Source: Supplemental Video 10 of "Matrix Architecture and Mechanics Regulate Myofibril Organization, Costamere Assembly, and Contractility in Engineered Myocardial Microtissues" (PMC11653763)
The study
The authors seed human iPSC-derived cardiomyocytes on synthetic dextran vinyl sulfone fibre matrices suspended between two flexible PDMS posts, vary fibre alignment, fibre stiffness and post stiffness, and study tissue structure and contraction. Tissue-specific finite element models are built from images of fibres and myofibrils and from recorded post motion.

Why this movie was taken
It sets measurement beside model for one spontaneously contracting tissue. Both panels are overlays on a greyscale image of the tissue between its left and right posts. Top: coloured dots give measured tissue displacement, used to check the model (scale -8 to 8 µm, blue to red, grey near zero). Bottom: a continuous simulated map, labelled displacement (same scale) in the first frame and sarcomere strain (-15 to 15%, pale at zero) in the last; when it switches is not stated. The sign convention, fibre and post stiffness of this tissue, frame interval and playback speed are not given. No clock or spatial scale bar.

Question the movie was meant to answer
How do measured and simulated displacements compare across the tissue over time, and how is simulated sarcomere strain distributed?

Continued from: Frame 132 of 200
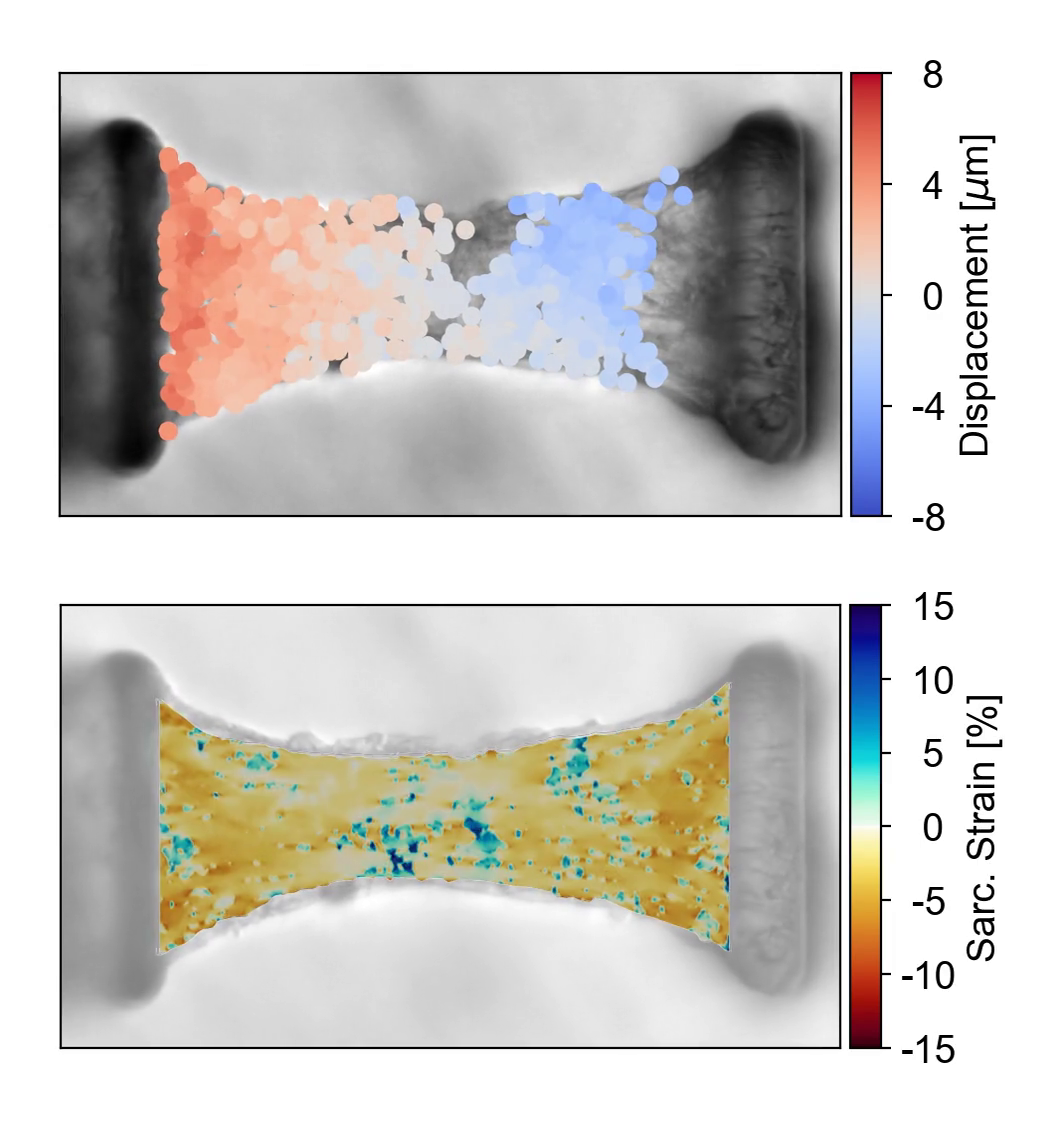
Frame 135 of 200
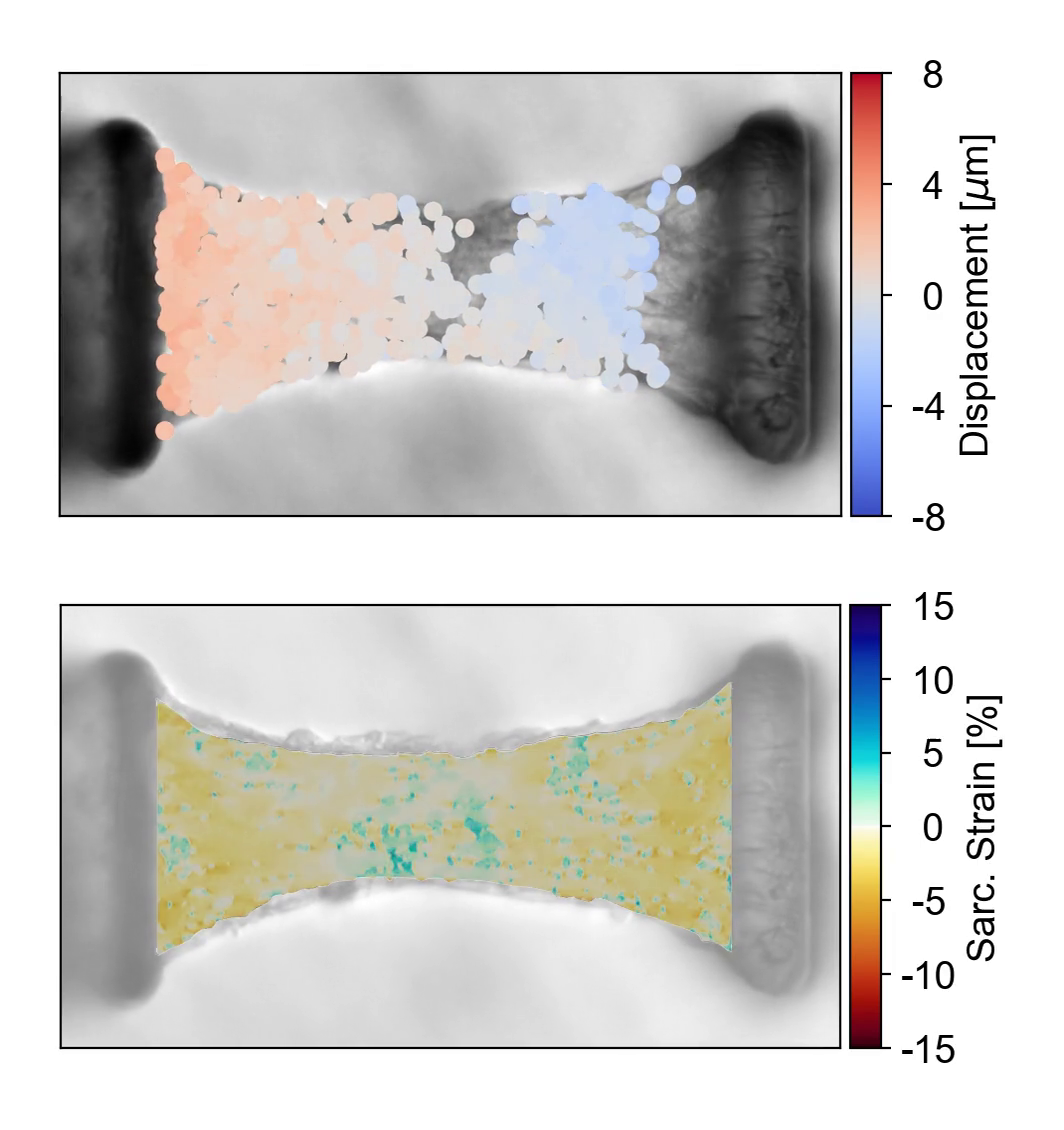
The cardiomyocytes are now in the fast part of relaxation. Falling calcium is probably letting cross-bridges detach in large numbers while bent posts and strained fibres pull the tissue out. Measured tissue beside the left post drops from about 4.5 to 2-2.5 µm in three frames, and the right side from about 3 to 1 µm, again without a visible wave.

Simulated sarcomeres lengthen at the same time, to less than 1% shortening at mid-span and 1-2% near the posts. Stretched patches fade where they stand, mostly to 2-4%. The strain pattern keeps its layout but does not shrink quite in proportion: weakly shortening mid-span appears to give up its strain sooner than the ends, perhaps because falling tension reaches weak regions' limits first; that is a guess. The measured tissue changes shape differently: its peak just inside the left post flattens, leaving the post-edge strip moving most, as at frame 85. A uniformly timed model might miss such internal length exchange, but the strain map cannot test this directly.

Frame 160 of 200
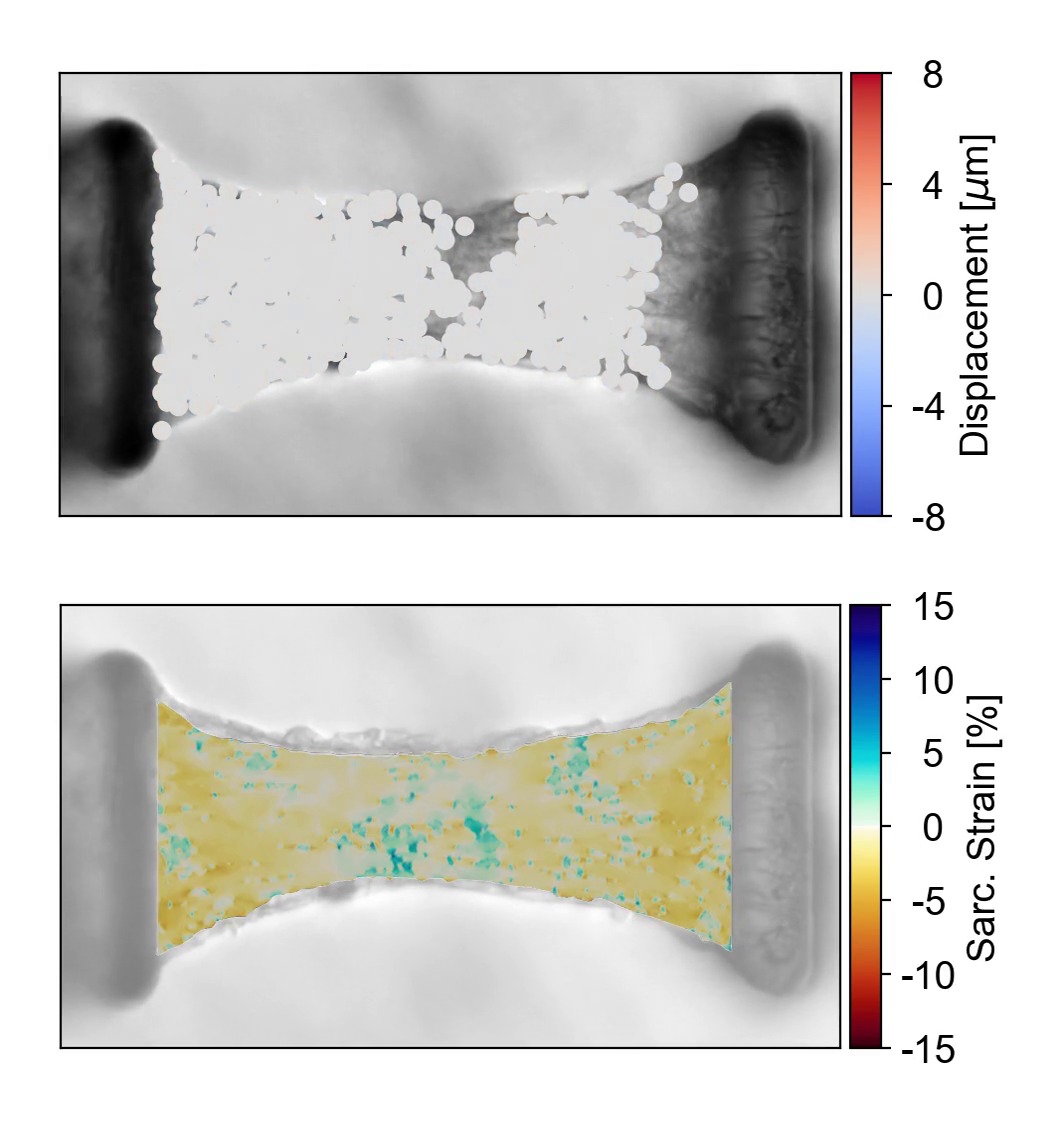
The cardiomyocytes finish relaxing and the measured tissue rests, while the simulation has already begun the next contraction. Beside the left post, displacement falls from 2-2.5 µm to about 0.5 µm by frame 139 and to near zero by 143, again slowing as the restoring force fades. Scattered residuals then vanish by 152, keeping the 50-frame replay pattern.

Simulated sarcomeres are nearly at resting length by 139, but a faint shortening pattern lingers through 143, so the earlier "zero by frame 38" missed a small tail in the model. The spots at the lower edge near the right post persist at rest, which fits a local model artefact.

By 160, simulated sarcomeres have shortened by less than 1% over much of mid-span and 1-2% near the posts, with stretched patches in their usual places at roughly 3-5%. This rising map closely resembles the falling map at 135, as expected if the model's strain depends on the current activation and not on history. The real tissue's rise and fall differed, so its cells or matrix probably have timing or viscous differences the model lacks.

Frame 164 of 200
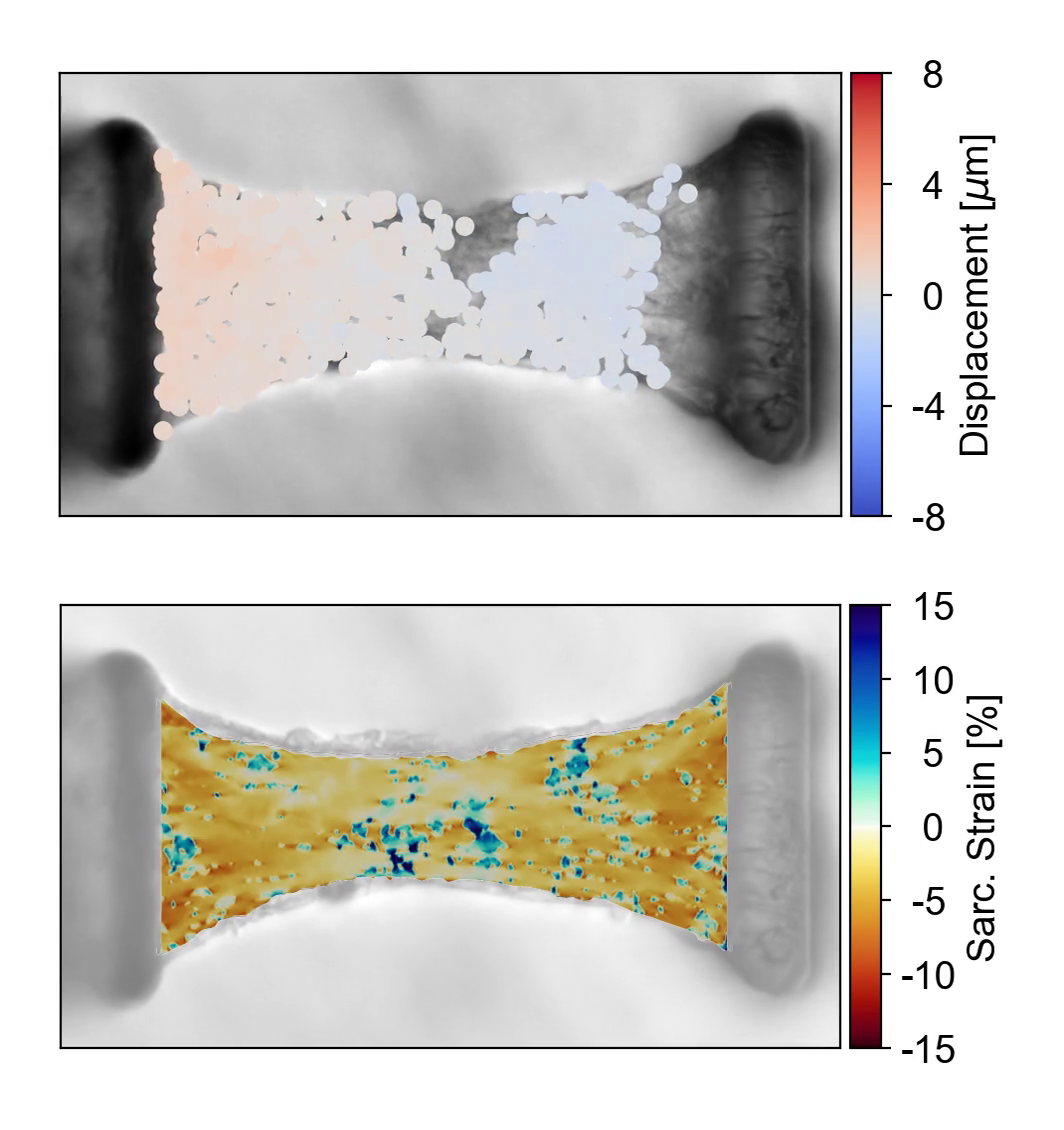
The cardiomyocytes start another contraction, and both ends draw inward together. Measured tissue is still through frame 161, stirs faintly at 162 and by 164 reaches about 1 µm beside the left post, with about 0.5 µm the other way on the right. This matches frames 64 and 114, so replay still fits.

Simulated sarcomeres, already active, deepen to roughly 1-2% shortening over most of mid-span and 3-5% near the posts, while stretched cores go from about 5% to beyond 10%. Many small stretched spots are flanked along the tissue's long axis by streaks of stronger shortening. That fits weak and strong segments in series: strong sarcomeres shorten further because the weak spots yield. Such internal stretch probably spends some contractile work on deforming tissue rather than bending posts.

The model's least-shortened zone, in upper mid-span, lies close to the tracking gap, so the measurement can hardly test it there.

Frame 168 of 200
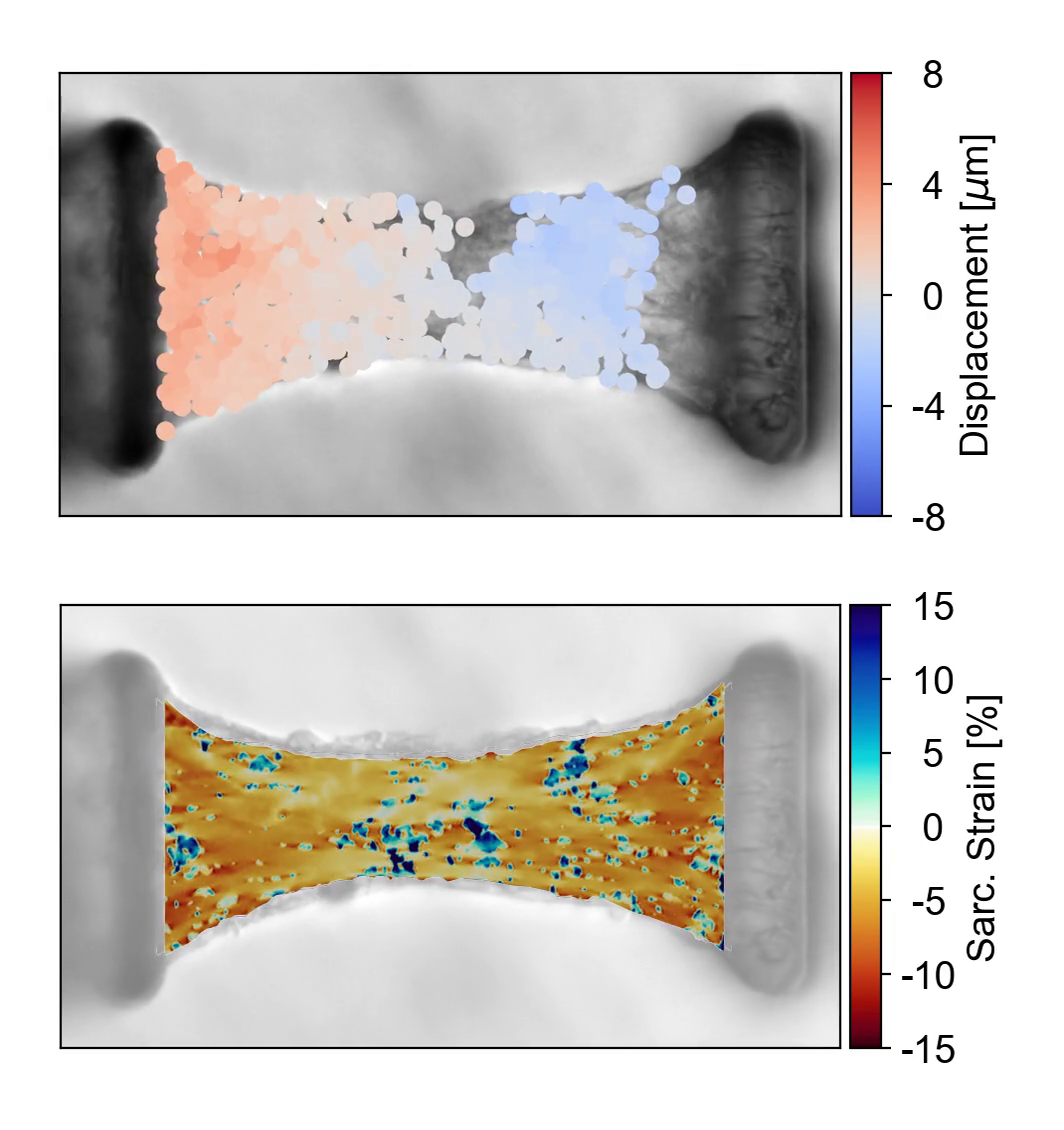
The cardiomyocytes keep building force, and both posts are still being drawn inward, probably because cross-bridges are still being recruited. Measured tissue beside the left post rises steadily from about 1 to about 3 µm, with about 3.5 µm just inside it, while upper tissue on the right reaches nearly 2 µm the other way. Simulated sarcomeres deepen to roughly 2-4% shortening at mid-span and 5-7% near the posts. Both panels match frame 118, so replay still fits.

The right side also shortens unevenly across its width: lower tracked tissue moves only about 1 µm. The model's largest stretched patches lie toward mid-span in the lower half, so weak segments there could be absorbing part of the pull. This link is tentative, because the model also stretches a cluster near the upper right edge, and lower tissue may shorten more in the untracked strip beside the post.

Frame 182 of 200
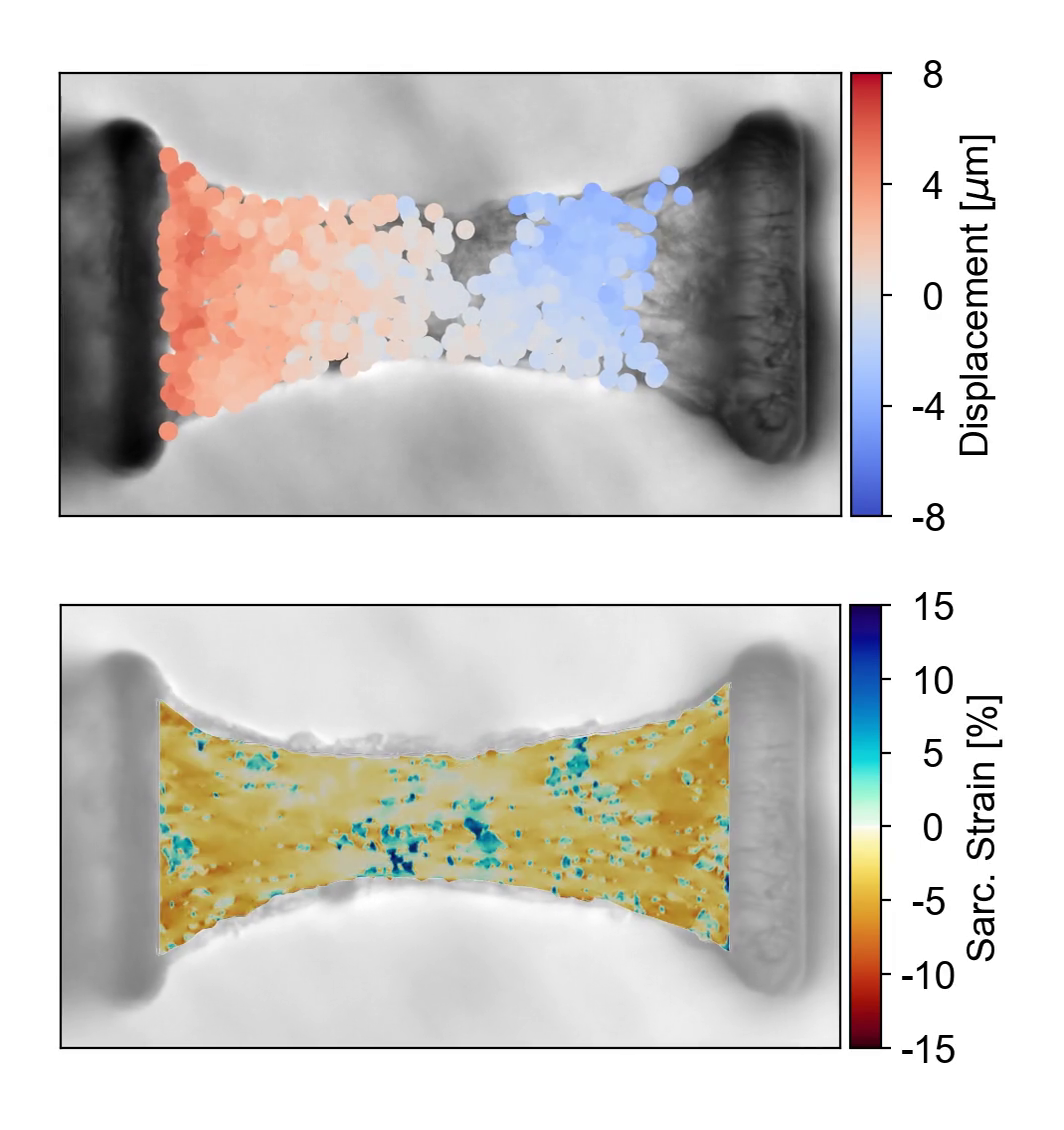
The cardiomyocytes reach peak force and begin to let go, and this starts inside the tissue before the left post recoils. Measured tissue at the post climbs to about 5-5.5 µm by frames 175-177 and is about 15% lower at 182. Meanwhile, the peak just inside it flattens and the post-edge strip comes to move most. Early on, post load is therefore probably nearly constant while stronger interior cells yield length. Isolated myofibrils also relax slowly at first, before a few weak sarcomeres give way [PMC7932984]; applying that at tissue scale is a guess.

Simulated sarcomeres shorten most around 172-176, then ease together to about 1% at mid-span and 3% near the posts, as at frame 132.

Tracked right-side tissue peaks at only about 3-3.5 µm, yet the inner face of the imaged right post is drawn in about 5 µm, like the left. With negligible inertia both posts carry equal force, so similar bending implies similar post stiffness. The untracked strip beside the right post must therefore shorten by roughly 2 µm, as the model predicts in kind.

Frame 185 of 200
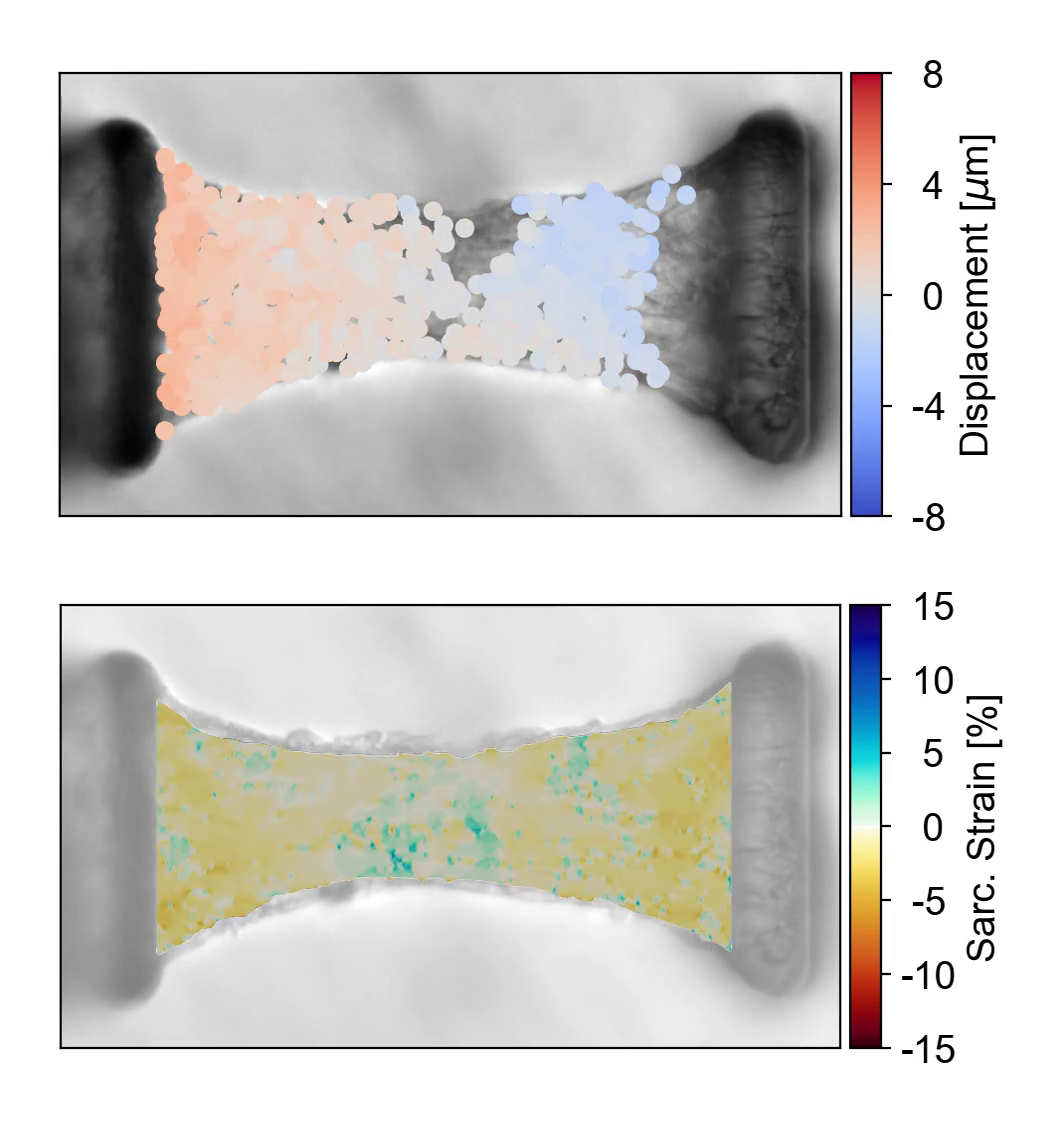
The cardiomyocytes drop force rapidly as cross-bridges probably detach in large numbers, and the bent posts pull the tissue back out. Measured displacement at the left post edge falls steadily from about 4.5 to 2-2.5 µm in three frames, while tracked right-side tissue goes from about 3 to 1 µm. Both imaged posts lose about 60% of their deflection. If they bend elastically, tissue force has fallen by a similar fraction, and the similar loss on both sides fits one shared tension falling along the tissue.

Lengthening is concentrated near the left end: tissue toward mid-span moves much less, so the steep gradient there flattens. The small leftward-moving cluster fades too, and a lone leftward point at the upper edge beside the tracking gap loses about half of its 1.5 µm. Since both follow the beat, local unevenness is plausible for each, though a single point is weak evidence.

Simulated sarcomeres ease to less than 1% shortening at mid-span and 1-2% near the posts, and stretched patches mostly fall below 4%. All this matches frame 135, so replay still fits.

